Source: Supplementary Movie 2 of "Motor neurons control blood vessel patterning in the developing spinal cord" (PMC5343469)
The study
The authors use mouse and chicken embryos, explants and cultured endothelial cells to ask how nerve cells of the developing spinal cord influence where blood vessels grow.

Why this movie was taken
It shows the "tube-touching" assay. Human brain microvascular endothelial cells (HBMECs), which form tube-like structures on growth factor-reduced Matrigel, were seeded together with motor neuron (MN) column explants dissected from E11.5 mouse spinal cord (3–4 explants per well). A companion movie uses explants from the neighbouring, dorsally adjacent region. The images are greyscale, with no fluorescent marker described; the large dense masses are the explants and the surrounding cells are HBMECs. Single panel, after an opening title card. Blue arrows were added by the authors to mark sites for judging tube–explant attachment. One image every 10 min for 410 min, 10x objective, 37 °C; no clock or scale bar is visible in the frames supplied.

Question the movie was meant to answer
How do endothelial cells and the tubes they form behave around a motor neuron explant, and do tubes contact it or stay attached over time?

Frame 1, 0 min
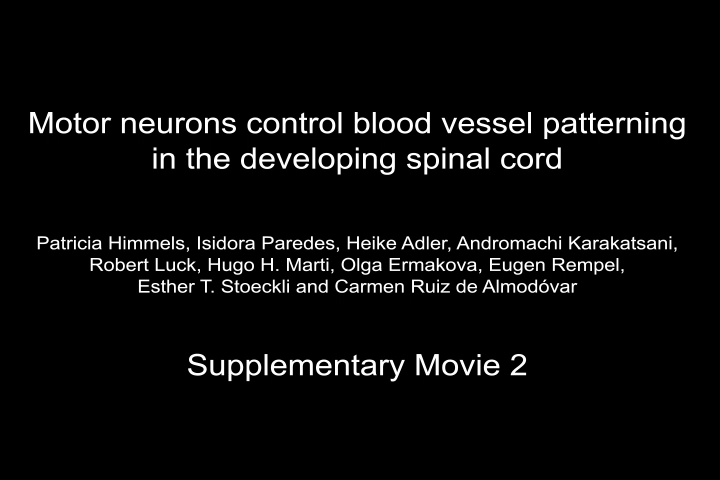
Two living parts share a well here: human brain microvascular endothelial cells, and pieces of motor neuron column from E11.5 mouse spinal cord. On growth factor-reduced Matrigel, endothelial cells typically grip laminin and collagen IV through integrins, pull on the gel, elongate and join end to end, forming a network of cords within hours. Because these cells assemble tubes without an explant, the network itself will say little about neuronal influence. The informative place is the border, where tubes may anchor on the tissue, stop short, or touch and let go.

In the embryo, vessels enter the neural tube from the surrounding perineural plexus, drawn largely by neural VEGF. Neurons could also restrain them, by repellent cues or by a decoy such as soluble Flt1 that binds VEGF, so attraction and exclusion are both plausible. Lost contacts would need care: network tension can also pull a tube off, which is why the dorsally adjacent explant is a useful comparison.

At this point no cells are visible, only the title card, so the state of the culture, including whether tubes have formed, is unknown. The title asserts motor neuron control, but that is the authors' conclusion, not evidence from this movie yet.

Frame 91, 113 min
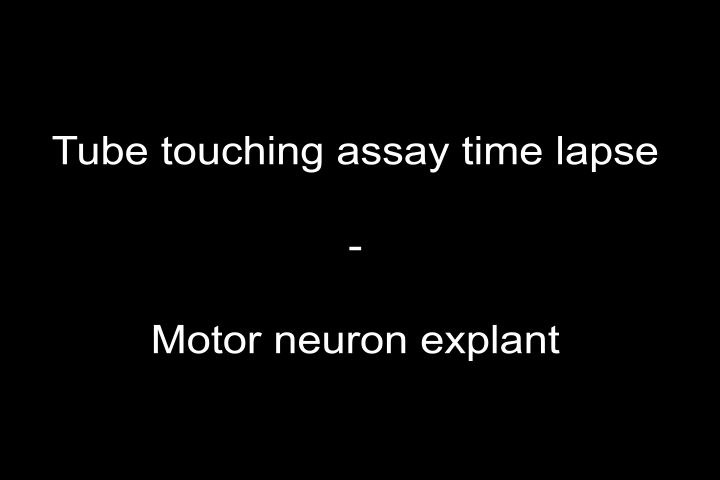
The endothelial cells and motor neuron explant are still unseen: a second title card only confirms that this is the motor neuron condition of the tube-touching assay. No biological change can be read from this interval, and the 113 min label should not be taken as culture age, because it is worked out from frame number and the title cards appear to be counted in it.

That matters for what comes next. On Matrigel, endothelial cells usually spread and begin linking up within the first few hours, so the first image of the culture could show anything from scattered cells to a connected network. If cords are already present then, the movie will mainly report whether they keep or lose their hold on the explant. If they are absent, it can also show whether the cells first build toward the neural tissue or away from it.

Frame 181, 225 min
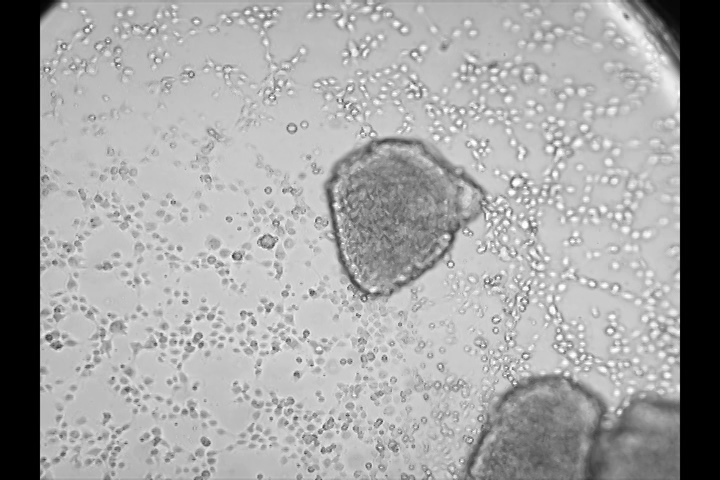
The endothelial cells are caught early in network building: many are still round, but others have become short spindles with fine processes, and loose chains already outline cell-free patches of gel. They have probably attached through integrins and begun pulling on the Matrigel, since strain in the gel and contact with neighbours can guide cells into such chains before continuous cords exist. Bright and dark cells probably sit at different focal heights on a curved gel, so this contrast does not indicate two cell states.

One motor neuron explant is fully in view and two more are partly visible, all compact with sharp borders. Endothelial cells lie close to the central explant's upper edge and pointed side but are sparse along part of its opposite flank. That unevenness could simply reflect seeding, so it is not yet evidence of repulsion. No mature tube is clearly anchored on the tissue, so the movie can follow contacts as they form as well as whether they last.

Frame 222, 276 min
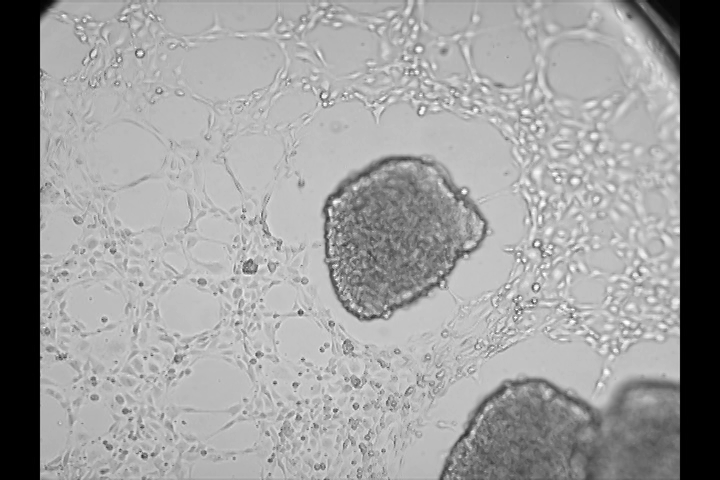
The endothelial cells have pulled together into a network over ten image steps, about 100 min at the stated 10 min interval, and as it formed they drew back from the motor neuron explant. Rounded cells lengthened into spindles and joined into cords around open gaps. Cells beside the explant's pointed end separated from it early, and the gap then widened into a nearly cell-free zone along its upper and right sides, bordered by a dense endothelial rim. Cells lying between two explants condensed into an aligned band.

Uneven seeding cannot explain this, because cells that were close have left. A repellent cue or a decoy that depletes VEGF would fit, but so would cords under tension pulling off a poorly adhesive mass, since similar gaps open far from the explant. The explant itself also moved about 15% of its diameter away from the upper rim, which accounts for most of the gap directly above it and about half of that beside the pointed end.

Two fine strands link explant and cords. The one off the pointed side first showed as a stub at the explant's edge, over gel already cleared, and reached the rim about two images later, so it is probably an outgrowing process, from an endothelial cell left at the border or perhaps an axon. The lower one belongs to a spindle cell that shifted from the explant's edge to the band.

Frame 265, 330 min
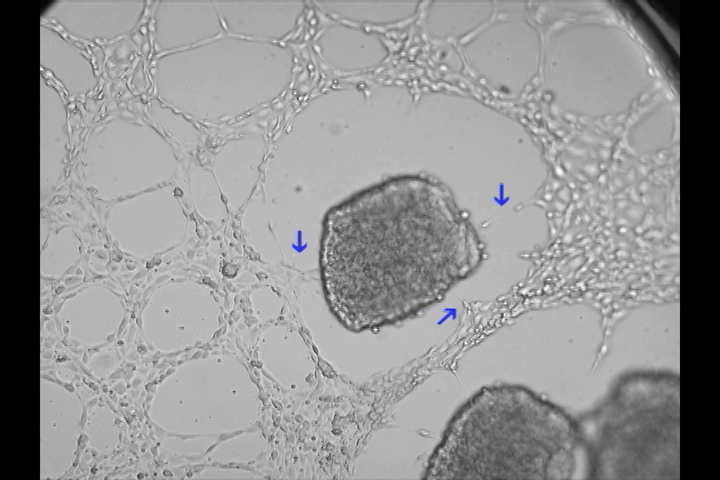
The endothelial network is tightening into cords, and its links to the motor neuron explants stay few and slender, some giving way while others form. Between the two explants, the loose band condenses into a taut cord. A forked process there touches the central explant and lets go more than once, ending short of it. The strand off the pointed side, continuous at first, thins and then appears broken, with one remnant near the explant and another toward the rim.

Two sites go the other way. From the far face of the band a spindle-shaped process reaches the second explant; its thick part travels out to the tissue edge and stays there for several images, while the tether back to the band thins to a thread. On the left flank, processes from the network cross the gap and meet the central explant late in the interval. Endothelial cells can therefore touch this tissue, but no broad tube has anchored on it.

Short-lived probing with little stable adhesion would fit a repellent cue or VEGF depletion. Yet gaps widen throughout the network, so actomyosin tension probably contributes, and the explant keeps drifting downward, which accounts for about half of the further widening above it. Directly below, the gap widens too as the band condenses, while along the lower right it barely changes.

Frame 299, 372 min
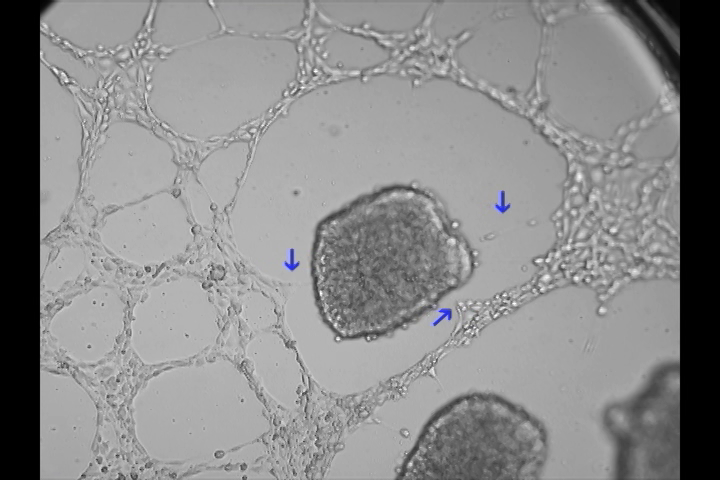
Contractile tension now dominates: the endothelial network pulls itself taut, and its few contacts with the motor neuron explants thin or let go. The ragged rim above the central explant smooths into a continuous arc and recedes, as a cord shortening under actomyosin pull would, while the dense sheet beside the pointed end compacts.

The firmest contact is on the left flank, and it does not last. A bridge several cells long meets the tissue for about three images, then its cells round up and draw back toward the network, leaving a thread that is barely detectable by the end. The tether to the second explant also comes free of it early. A long forked process pointing toward the other explants retracts steadily, about twice as fast in the last few images; its cell rounds up near the cord while parallel threads, probably retraction fibres, stay behind on the gel. Adhesions peeling under load would do this, and since its tip already stood clear of the explants, it needs no repellent. The fragments of the broken strand off the pointed side are left isolated as the rim withdraws.

Below the central explant, the forked tip holds its place as its base opens into a tent, so it is probably anchored, to gel or perhaps tissue, but no firm attachment is visible. The explants also shift and two separate, so they are not fixed reference points.

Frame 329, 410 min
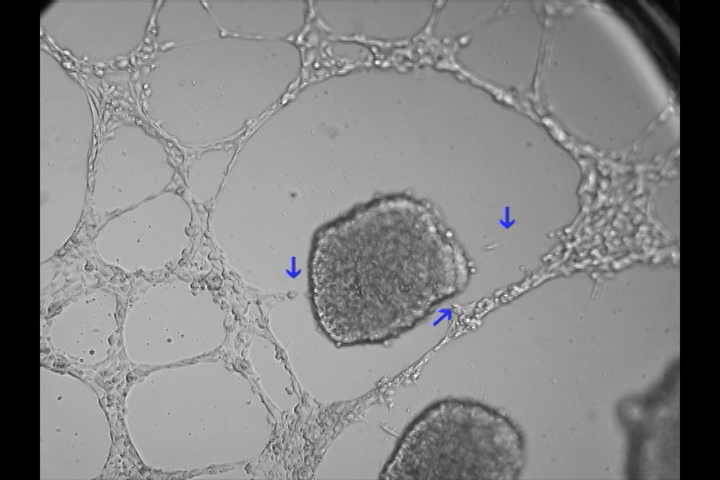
The endothelial network ends by coarsening under tension, with no tube broadly anchored on the central motor neuron explant. The rim retreats on both sides, the cord below the explant thins, and its cells bunch at a node, as expected if actomyosin pull draws cells out of stretched segments. The gap above the explant reaches about 70% of the explant's diameter.

Three border sites differ. Off the pointed end, only one fragment stays distinct; it moves no more than about as far as the explant while the outer one is gathered in by the rim, so it is probably stuck to gel. Below, the tent narrows, and its tip meets the explant's edge and remains there as the explant drifts toward it; the cord kinks at this point, suggesting a pinned site, though whether it is glued to tissue or only lies against it is unclear. On the left, the thread thickens again into a slender process that reaches the tissue and stays for about four images; in the last image a rounded body sits just short of the tissue instead, perhaps the same cell retracting after it let go.

Poor anchorage under tension therefore fits well; repulsion or VEGF depletion remains possible, and needs the dorsally adjacent explants as a comparison.

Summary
Endothelial cells on Matrigel self-organise by gripping the gel, pulling, elongating and joining neighbours; actomyosin tension then coarsens the network. That mechanism comes from other work (in carcinoma cells on Matrigel, myosin inhibitors slow the widening of such gaps, PMC6834294), but the sequence here fits it. At 225 min the cells were mostly rounded or short spindles, some close to the central motor neuron explant. By 276 min they had formed a network and drawn away from much of the explant, while the explant itself moved away from the upper rim. Around 330 min one fine strand broke and a forked process touched and let go, but a process reached the second explant and others met the central one's left flank. Between 330 and 372 min the left-flank bridge thickened, then its cells rounded up and withdrew, the second explant's tether came free, and a long process retracted, leaving threads behind. By 410 min the wide lacuna around the explant persisted; a renewed left-flank process had just ended short of the tissue, and a tip still lay at the lower edge.

These labels count the title cards. The culture is shown in 36 distinct images, the first at 225 min, so at the stated 10 min per image label differences understate real intervals about twofold.

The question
The movie answers this largely. Endothelial cells organise around the motor neuron explant without building a broad, stable attachment. They do touch it: a left-flank bridge met the tissue between 330 and 372 min and withdrew, then a thinner process returned before 410 min and let go, and one process touched the second explant for several images. Only the lower tip is still at the edge at 410 min, and its adhesion is unclear. Contacts were therefore few, slender and mostly transient.

The companion movie, with a dorsally adjacent ingression-site explant, differs: a cord several cells wide stays on the explant's lower face to the last image, although one slender tube near it breaks late. One movie of each supports weaker attachment to motor neuron tissue but cannot establish it.

It does not show why. Repulsion, VEGF depletion, poor adhesion and network tension all remain possible. In mouse embryos motor neurons are reported to secrete VEGF together with its decoy receptor sFLT1 (PMC7793711), but nothing in this movie reports either.

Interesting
First, the lacuna around the central explant becomes larger than the fully visible meshes elsewhere (372, 410 min), nearly three times the area of the largest mesh away from the explants by 410 min. A large gap also forms beside the companion explant, so a gap alone is not specific to motor neurons; it could reflect a diffusible cue or a mechanical obstacle around which meshes merge. Inert beads, fixed explants and explants with candidate cues blocked could separate these.

Second, the explants move. The central one travels about 40% of its diameter, accounting for more than half of the gap opening directly above it, its projected area shrinks by about 15% and its pointed end becomes blunter; the neighbouring two separate between 330 and 372 min. The companion explant's pointed end blunts too, so tissue surface tension may round explants generally while gel strain or tethers move them. I am confident of the movement but not its cause; beads in the gel, with and without endothelial cells or myosin inhibition, would test this.

Third, small rounded bodies sit along the central explant's border, more evident by 372 and 410 min. They could be neural cells leaving or dying, or retained endothelial cells, which would mean that single cells can adhere where cords do not. Identity is a guess; labelled HBMECs, neural markers and a death dye would resolve it.

